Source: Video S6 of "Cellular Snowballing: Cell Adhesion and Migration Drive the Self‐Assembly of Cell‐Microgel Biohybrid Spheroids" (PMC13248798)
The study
The authors culture adherent mammalian cells together with gelatin methacryloyl (GelMA) hydrogel microparticles (microgels) of different sizes, on flat dishes or in confining wells, and film how cells and microgels behave together over days.

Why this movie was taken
It is the small-microgel condition (average diameter about 28 µm) of the series in a geometrically constrained environment, a low-attachment U-bottom well of a 96-well plate. NIH/3T3 mouse fibroblasts (about 15 µm in suspension; about 120,000 per well) were mixed with microgels at the start. Companion movies use medium or large microgels, cells only, or microgels only. Left: brightfield. Right: the same field in the green (GFP) fluorescence channel; the paper does not state for this movie what carries the green signal, probably the cells. Incucyte imaging, 4x objective, images every 30 min. Printed clock runs from 0d00h00m to 4d23h30m. Scale bar 1 mm. The microgel size is taken from the video number; no label in the frames confirms it.

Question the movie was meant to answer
How do the distribution, size and shape of the cell and microgel material in the well change over about five days?

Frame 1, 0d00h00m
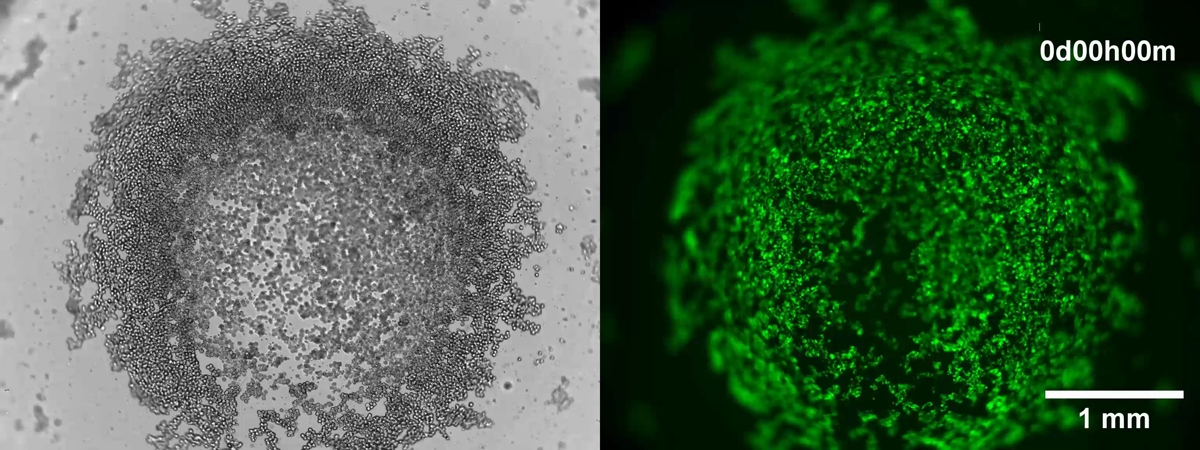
NIH/3T3 fibroblasts are anchorage-dependent cells that use integrins to grip matrix, cadherins to hold one another, and actomyosin to pull on both. The low-attachment, U-shaped well gives them almost nothing to hold, so the available partners are other fibroblasts and the GelMA microgels, whose gelatin backbone keeps integrin-binding motifs. At about 28 µm, a microgel is only around twice the width of a suspended cell, so one fibroblast could plausibly touch several and bridge them. The experiment asks whether cell adhesion and traction can turn this loose mixture into one tissue-like body, and how its size and shape then evolve.

At time zero the cells and microgels are settled but not yet organised into a tissue. Material covers a patch about 3.5 mm wide, with a crowded surround of small round particles, a sparser centre and a ragged edge of loose clumps. The green signal, probably from the fibroblasts, appears as cell-sized points and short clusters throughout the patch, so cells seem mixed among the microgels. Its blur at the rim and centre probably reflects the curved well floor leaving focus. No smooth boundary suggests collective tension yet; this arrangement most likely records seeding and sedimentation.

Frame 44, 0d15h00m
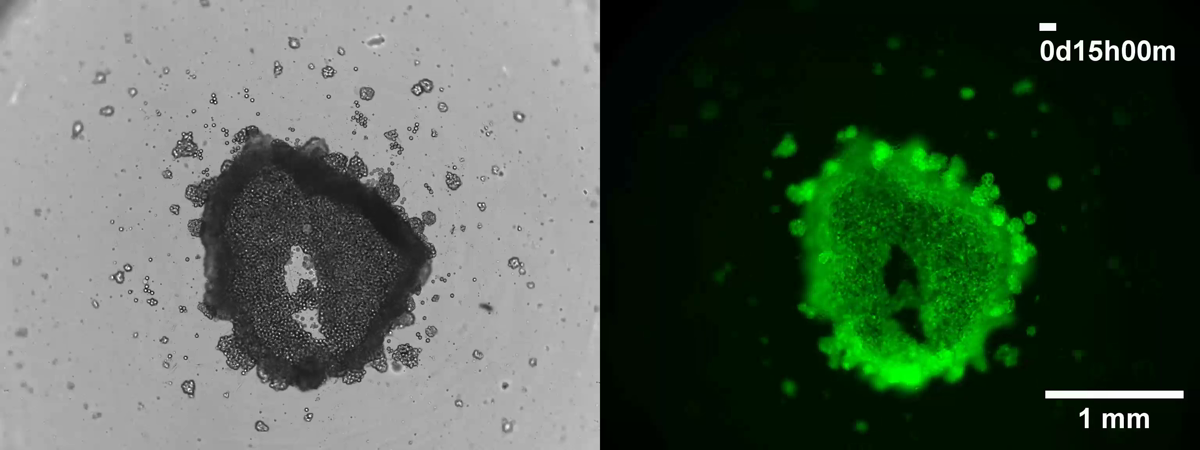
The fibroblasts have pulled the loose mixture into one cohesive sheet, probably by gripping microgels and one another and contracting with actomyosin. The mass shrinks from about 3.5 mm to 2.3 mm wide within two hours, then more slowly to about 1.7 mm, as expected if packed microgels and tightening contacts increasingly resist traction. Division is too slow to explain this and would add material. Sliding down the curved floor is also unlikely to drive it: in companion wells of this study, medium microgels alone stay spread out, while cells alone draw into clumps within hours.

The margin consolidates into a thick, optically dense rim with strong, blurred cell signal, suggesting that the edge piles up or curls. Tissue seals the gap at the lower margin and bridges the central void, leaving two shrinking holes where seeding was sparse. Outside, ragged clumps round into compact beads, a small-scale version of the same contraction, and some join the rim. Scattered particles without signal are probably cell-free microgels; the cells-only well fluoresces too, so the signal marks fibroblasts.

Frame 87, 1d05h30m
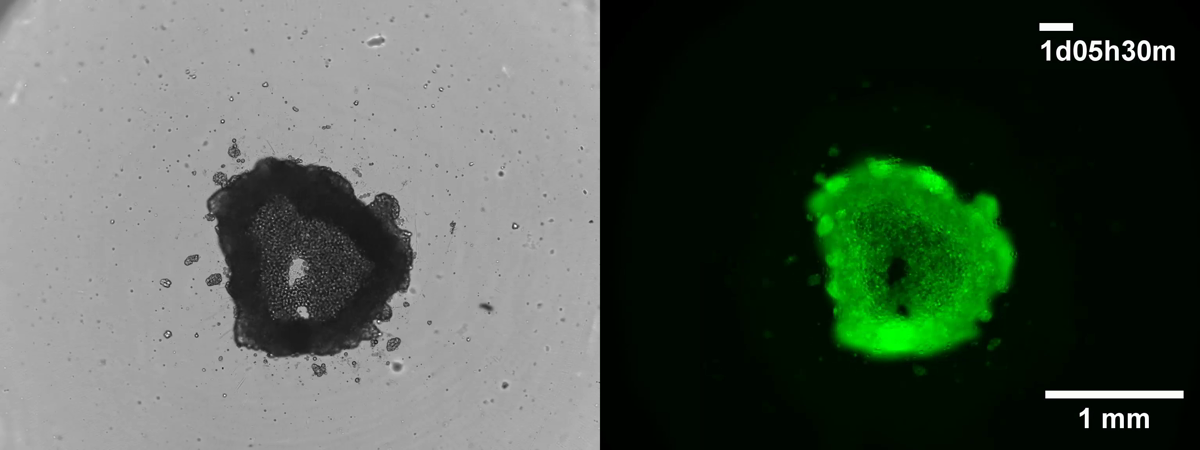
The fibroblasts keep compacting the sheet, now much more slowly: it narrows from about 1.7 to 1.5 mm and loses roughly a third of its projected area in 14.5 hours. Much of that material goes into the rim, which widens inward as the thin, granular centre shrinks. This strengthens the idea that the edge is rolling or piling up into a thicker, three-dimensional tissue, probably under actomyosin tension. The stronger rim signal fits more cells stacked in depth, although division or higher reporter expression could contribute.

Nearby beads of cells and microgels move inward, dock on the rim and lose their separate outlines, turning a knobbly margin into a smoother one. The curved floor may bring them into contact; cell adhesion and tissue tension would then fuse them. The lower hole nearly closes and the upper one shrinks, more likely by gathering of the surrounding sheet than by new growth. The angular outline shows that rounding is incomplete.

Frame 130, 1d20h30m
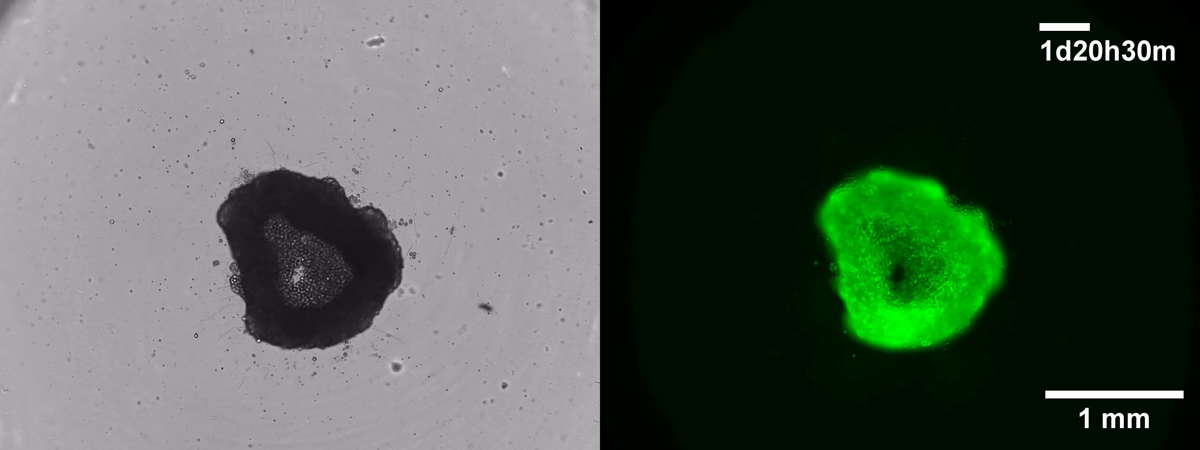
The fibroblasts keep drawing the tissue inward, and most of the lost area now comes from the thin centre. The whole mass narrows only from about 1.5 to 1.35 mm, losing roughly a fifth of its area, while the granular centre loses about half. The rim keeps nearly the same projected area as it advances inward, so it is probably taking up central cells and microgels and thickening under actomyosin tension. Division may add cells, but it cannot be separated here. The lower hole closes and the upper one shrinks to a small gap.

The remaining beads nearby dock and blend into the rim, and its separate bright knobs fade into more even signal. This resembles the fusion of tissue aggregates, where tension flattens bumps, though a concavity about 0.06 mm deep persists along one flank. Fine hairlike lines come into view around the margin as it retreats. They stay fixed to the floor rather than moving with the tissue, so they are more likely marks or residue on the well than fibroblast protrusions.

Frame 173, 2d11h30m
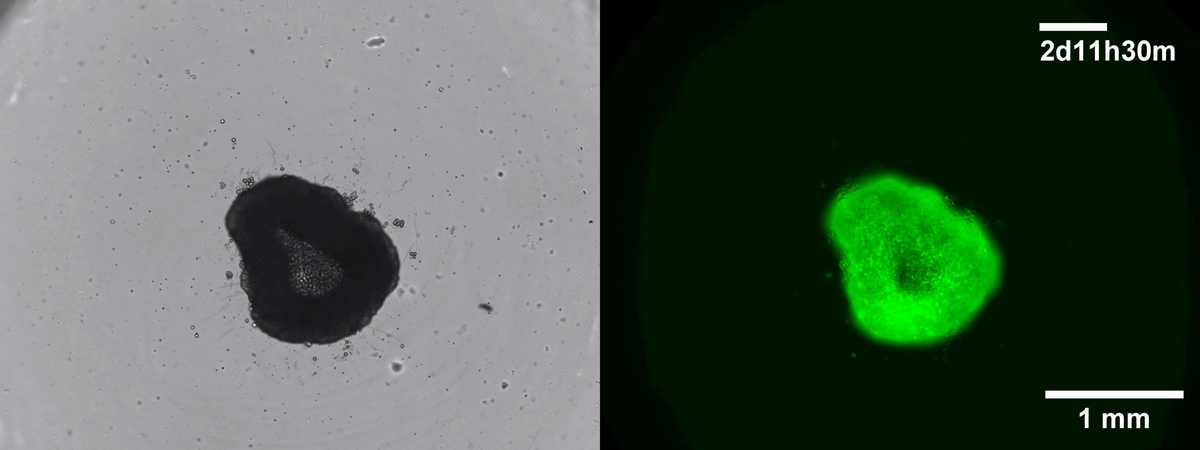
The fibroblasts are still compacting the tissue, slowly and without a sudden step, and the thin centre still gives up most of the area. The mass narrows from about 1.35 to 1.25 mm, while the granular centre again loses roughly half its area and the rim advances over it with little change in its own footprint. The last clear gap closes by about 2d06h, leaving a weakly fluorescent hollow where tissue is probably still thinnest. Continued gathering by actomyosin tension explains this better than growth, since any cells added by division do not enlarge the outline.

The outer margin becomes smoother, but the flank concavity persists and the body grows slightly more elongated, so contraction is stronger across its short axis. Packed microgels and newly deposited matrix may be making the tissue too stiff to round up quickly. More of the hairlike lines are exposed as the edge withdraws. They keep their places on the well floor, which fits floor marks or residue left behind better than protrusions that pull.

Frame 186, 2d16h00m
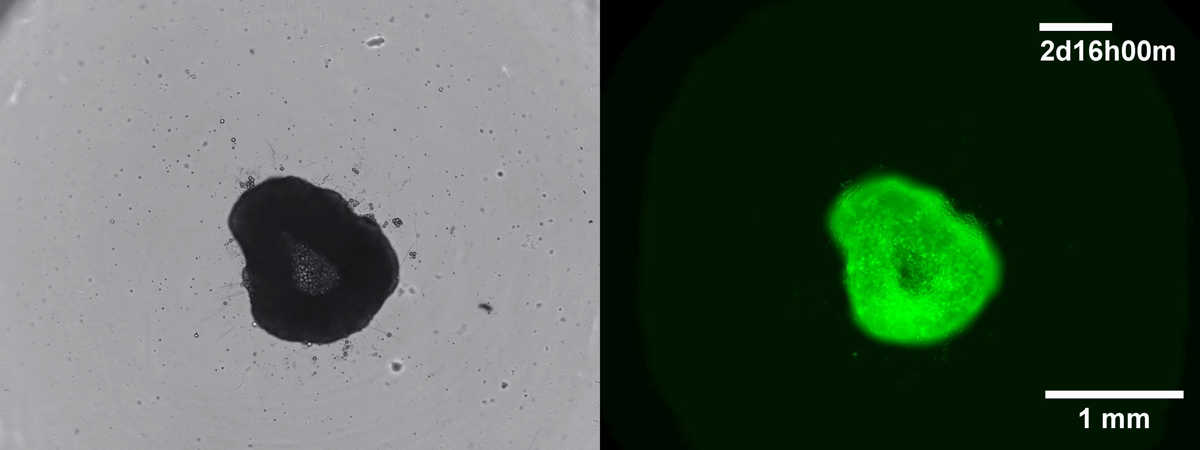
The fibroblasts keep drawing in both the outer margin and the thin centre, at about the same pace as before. In 4.5 hours the tissue loses nearly 4% of its area, about 0.8% per hour, and narrows by a few hundredths of a millimetre to about 1.2 mm. The granular centre gradually loses roughly a quarter of its area, mostly at its narrow end, and this alone covers the area lost by the whole body. The rim therefore still advances inward with its footprint unchanged, probably thickening under actomyosin tension as it takes up central cells and microgels; division or matrix deposition could also make the centre more opaque.

The weakly fluorescent hollow becomes only slightly less distinct, so cells are probably still sparse or thinly stacked there. The flank concavity holds while the body shortens mainly across its short axis. Contraction is thus not yet balanced by packed microgels and matrix, but it reshapes the tissue unevenly.

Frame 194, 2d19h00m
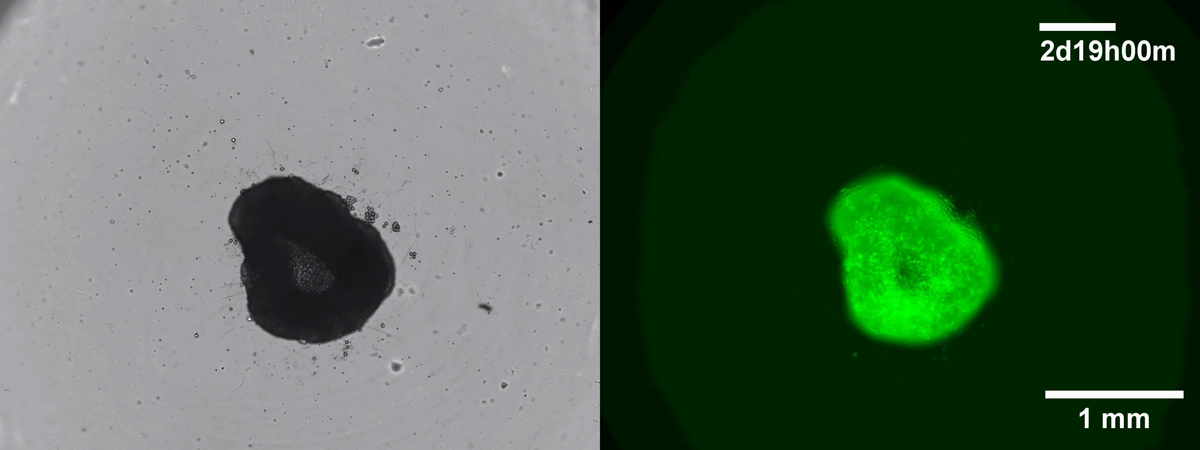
The fibroblasts are still compacting the tissue slowly: over three hours it loses about 2% of its area, and the margin opposite the concavity withdraws by about 0.03 mm. Part of that is a small shift of the whole body, because the concave side moves out by about 0.02 mm. The granular patch keeps shrinking, by a fifth or more, and transmits less light, while the weakly fluorescent hollow fills a little. Inward gathering of cells and microgels explains these changes together; division or matrix deposition could contribute.

A few small clumps along the upper flank stand out more clearly from the margin instead of blending into it, as the body withdraws from them. Their rounded units become distinct, so they are probably microgels only loosely held by cells. A separate clump farther out creeps slightly along the flank. Incorporation of loose material is therefore not uniform around the perimeter. The concavity persists. Background fluorescence rises by the same amount across the whole well in one step, so overall brightness cannot be read as cell growth or higher expression.

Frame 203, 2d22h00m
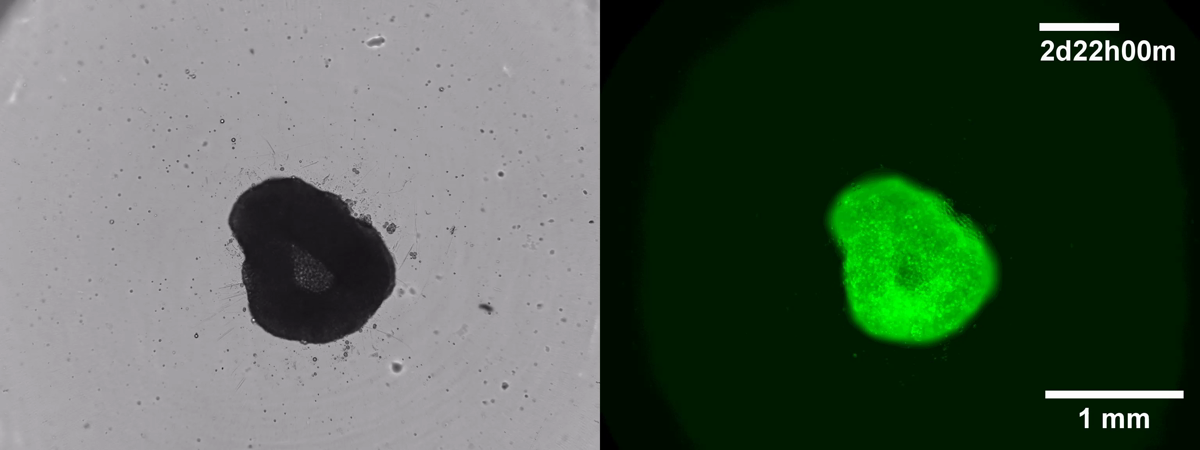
The fibroblast tissue changes little as a whole over these three hours. It is still about 1.2 mm across with the flank concavity intact, and it loses only a little over 1% of its area, so compaction continues but is slow. The granular centre becomes only marginally less transparent. The weakly fluorescent hollow persists but is slightly less distinct, so cells are still filling it gradually.

The visible activity is local. Along the upper flank, the tissue gradually draws in the small clumps closest to its edge; they lose their separate outlines and leave a finely scalloped margin. This adds to my suggestion that the edge was withdrawing from them: at least the nearest were still attached and are being recovered, probably by cell adhesion and short-range traction. A more distant clump stays outside but creeps about 0.04 mm closer, so it may already be tethered, although no connecting process can be seen.

Background fluorescence drops back by 2d20h00m without a matching change in the tissue's outline, confirming that its earlier rise did not report cell growth.

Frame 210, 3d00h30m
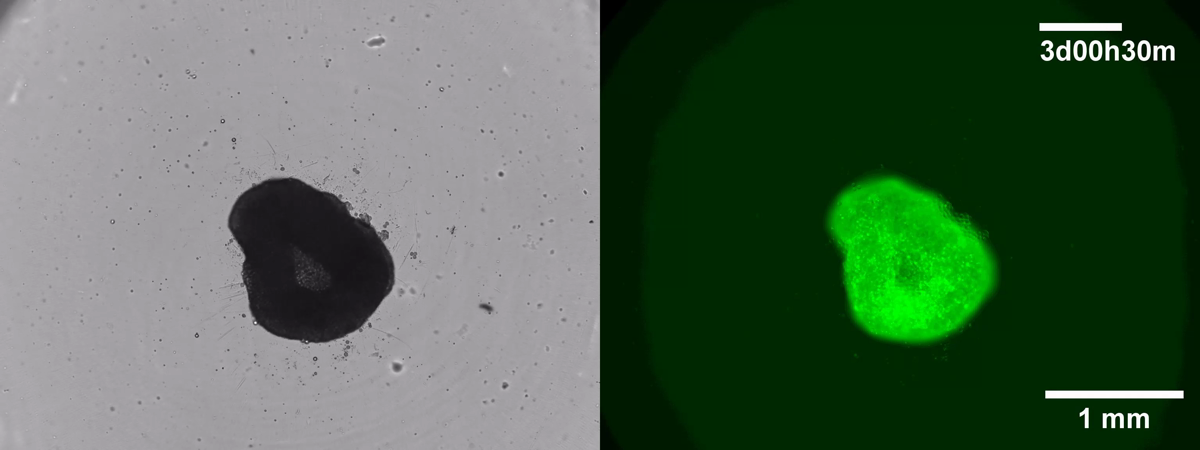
The fibroblast tissue keeps compacting very slowly: over these 2.5 hours it remains about 1.2 mm across but loses a little under 2% of its area, nearly evenly around the margin. The flank concavity shows no measurable rounding. Contractile tension is therefore still shrinking the body against the resistance of packed microgels and matrix, without changing its shape. The granular centre shrinks and dims, and the weakly fluorescent hollow evens out a little further, so thickening there continues.

The upper flank is still recruiting material. The clump that had stayed outside moves about 0.07 mm inward and now touches the scalloped margin, while the small particles beside it and farther out stay put. Such selective movement argues for a local attachment, probably cell processes under traction, rather than general sliding down the well floor, although no connecting process can be resolved. The clump keeps its own outline, so contact is not yet fusion.

Whole-well fluorescence steps up and down independently of the tissue, so it does not report cell number.

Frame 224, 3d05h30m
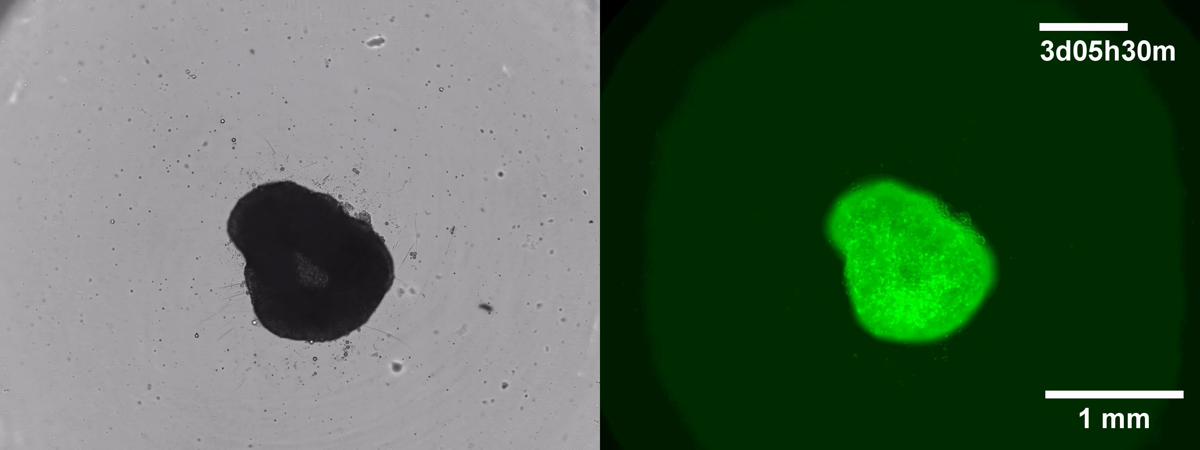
The fibroblasts continue to compact the tissue slowly while its thin centre fills. Over five hours the body stays about 1.2 mm across but loses about 2.5% of its area, mostly through a retreat of 0.02 to 0.03 mm at its upper end, with no clear rounding of the flank concavity. The granular centre steadily shrinks and transmits less light, and the weakly fluorescent hollow becomes harder to distinguish from the tissue around it. Together these suggest that cells are accumulating over or within the hollow, probably by migration or slow inward gathering, with division as another source. Matrix deposition alone could darken the centre but would not easily even out the cell signal. The bright patch beside the hollow also fades a little, which could reflect redistribution, lower reporter signal or bleaching.

On the upper flank, the clump that had reached the margin moves closer and largely blends into its scalloped edge, whereas particles farther out stay put. Contact is therefore progressing toward fusion, consistent with adhesion and short-range traction.

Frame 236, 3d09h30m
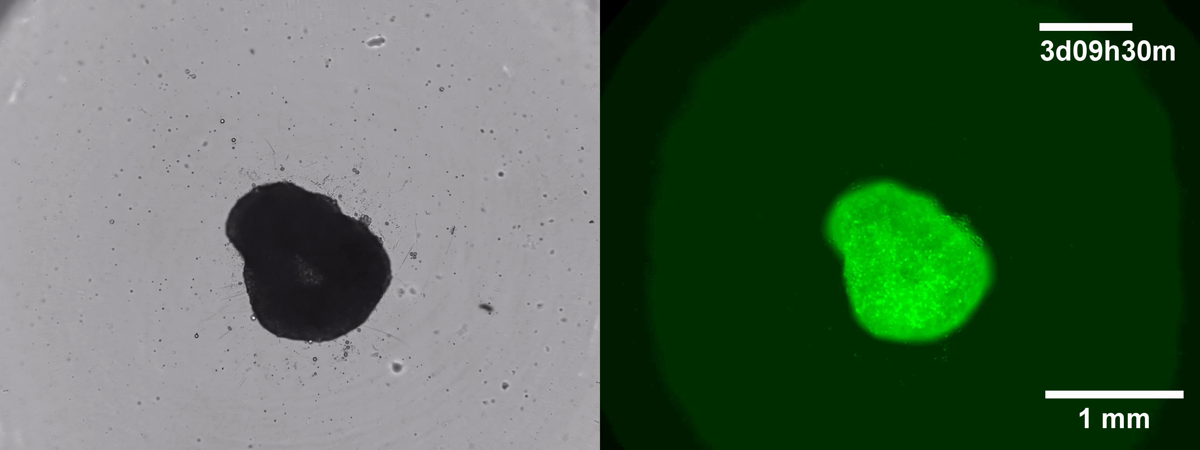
The fibroblasts still draw the tissue in slowly, about 1.2 mm across, losing nearly 2% of its area in four hours. The upper flank retreats by about 0.03 mm, partly because the whole body shifts slightly toward its concave side, and the concavity keeps its depth. The granular window has shrunk to a faint remnant, so the tissue is now nearly opaque throughout, probably from cells and microgels gathering inward, with division or matrix deposition contributing.

A small, weakly fluorescent hollow can still be made out at the centre, a little over a tenth dimmer than its surroundings, and it evens out no further in this interval. Opacity is now rising faster than cell signal, which could mean microgels or matrix supply part of the filling.

On the upper flank, one of the attached clumps sinks into the margin and loses its outline, as expected if cell adhesion and traction draw it in. A neighbouring clump of rounded bodies with little signal, probably microgels not yet covered by cells, stays attached and distinct. A bright, cell-sized point appears at its inner edge late on, possibly a fibroblast moving into the junction.

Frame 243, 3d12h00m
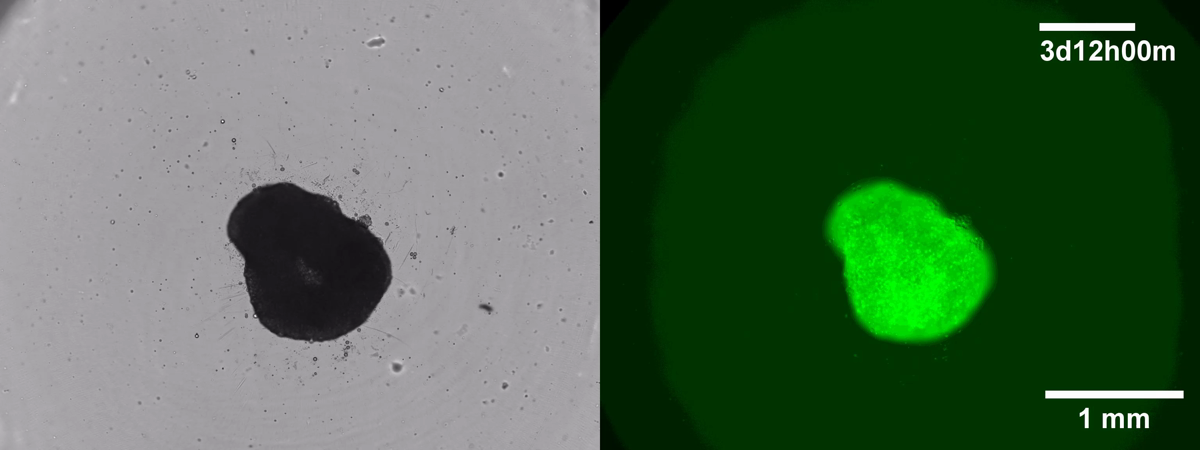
The fibroblast tissue changes little over these 2.5 hours. It remains about 1.2 mm across, loses only about 1% of its area, the flank concavity does not round up, and the faint granular remnant at the centre transmits about as much light as before, so filling there has slowed or paused.

The tissue gives a stronger cell signal, most obvious in its broad lower part, in which single cell-sized points are harder to pick out and the hollow is less distinct. This does not show cells rearranging or multiplying: the last rise comes within half an hour, without any change in outline or opacity, and the body and the empty well brighten by the same proportion, about 6%. That is what rescaling of the displayed fluorescence would give, and it is too fast for division or new reporter synthesis. I would not read it as growth.

On the upper flank, the rounded, weakly fluorescent bodies stay attached but uncovered, so incorporation of these probable microgels has stalled, perhaps because few fibroblasts have spread over them.

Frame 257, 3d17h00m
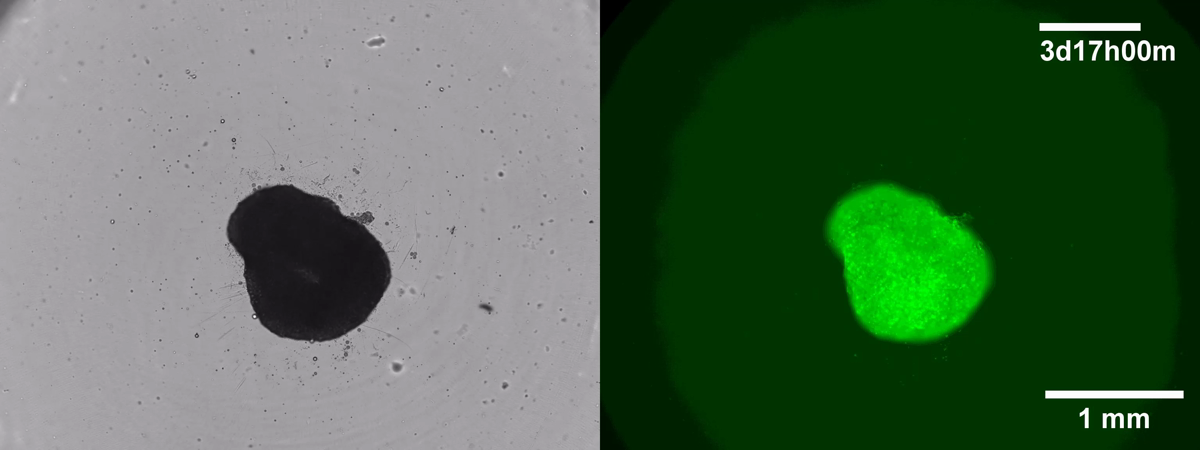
The fibroblasts draw the main body in by a further 2% of its area over five hours, with one to two hundredths of a millimetre of retreat at the upper margin and the flank concavity intact. The centre resumes slow filling: its last translucent patch narrows to a faint slit and the weakly fluorescent hollow can no longer be told from its surroundings, so cells as well as opaque material now occupy it. Cells and microgels drawn together there are the likeliest source, although matrix deposition could also add opacity.

On the upper flank, the clump of rounded, weakly fluorescent bodies does not sink in. It moves slightly outward and ends up projecting from the margin on a narrower row of rounded units, so its attachment to the body is loose. Bright points appear at its base late in the interval and could be fibroblasts bridging probable microgels to the tissue.

The cell signal fades gradually by about 6% while the empty well stays at the same level and tissue area barely changes. Bleaching or lower reporter signal could explain that; it gives no sign of cell loss.

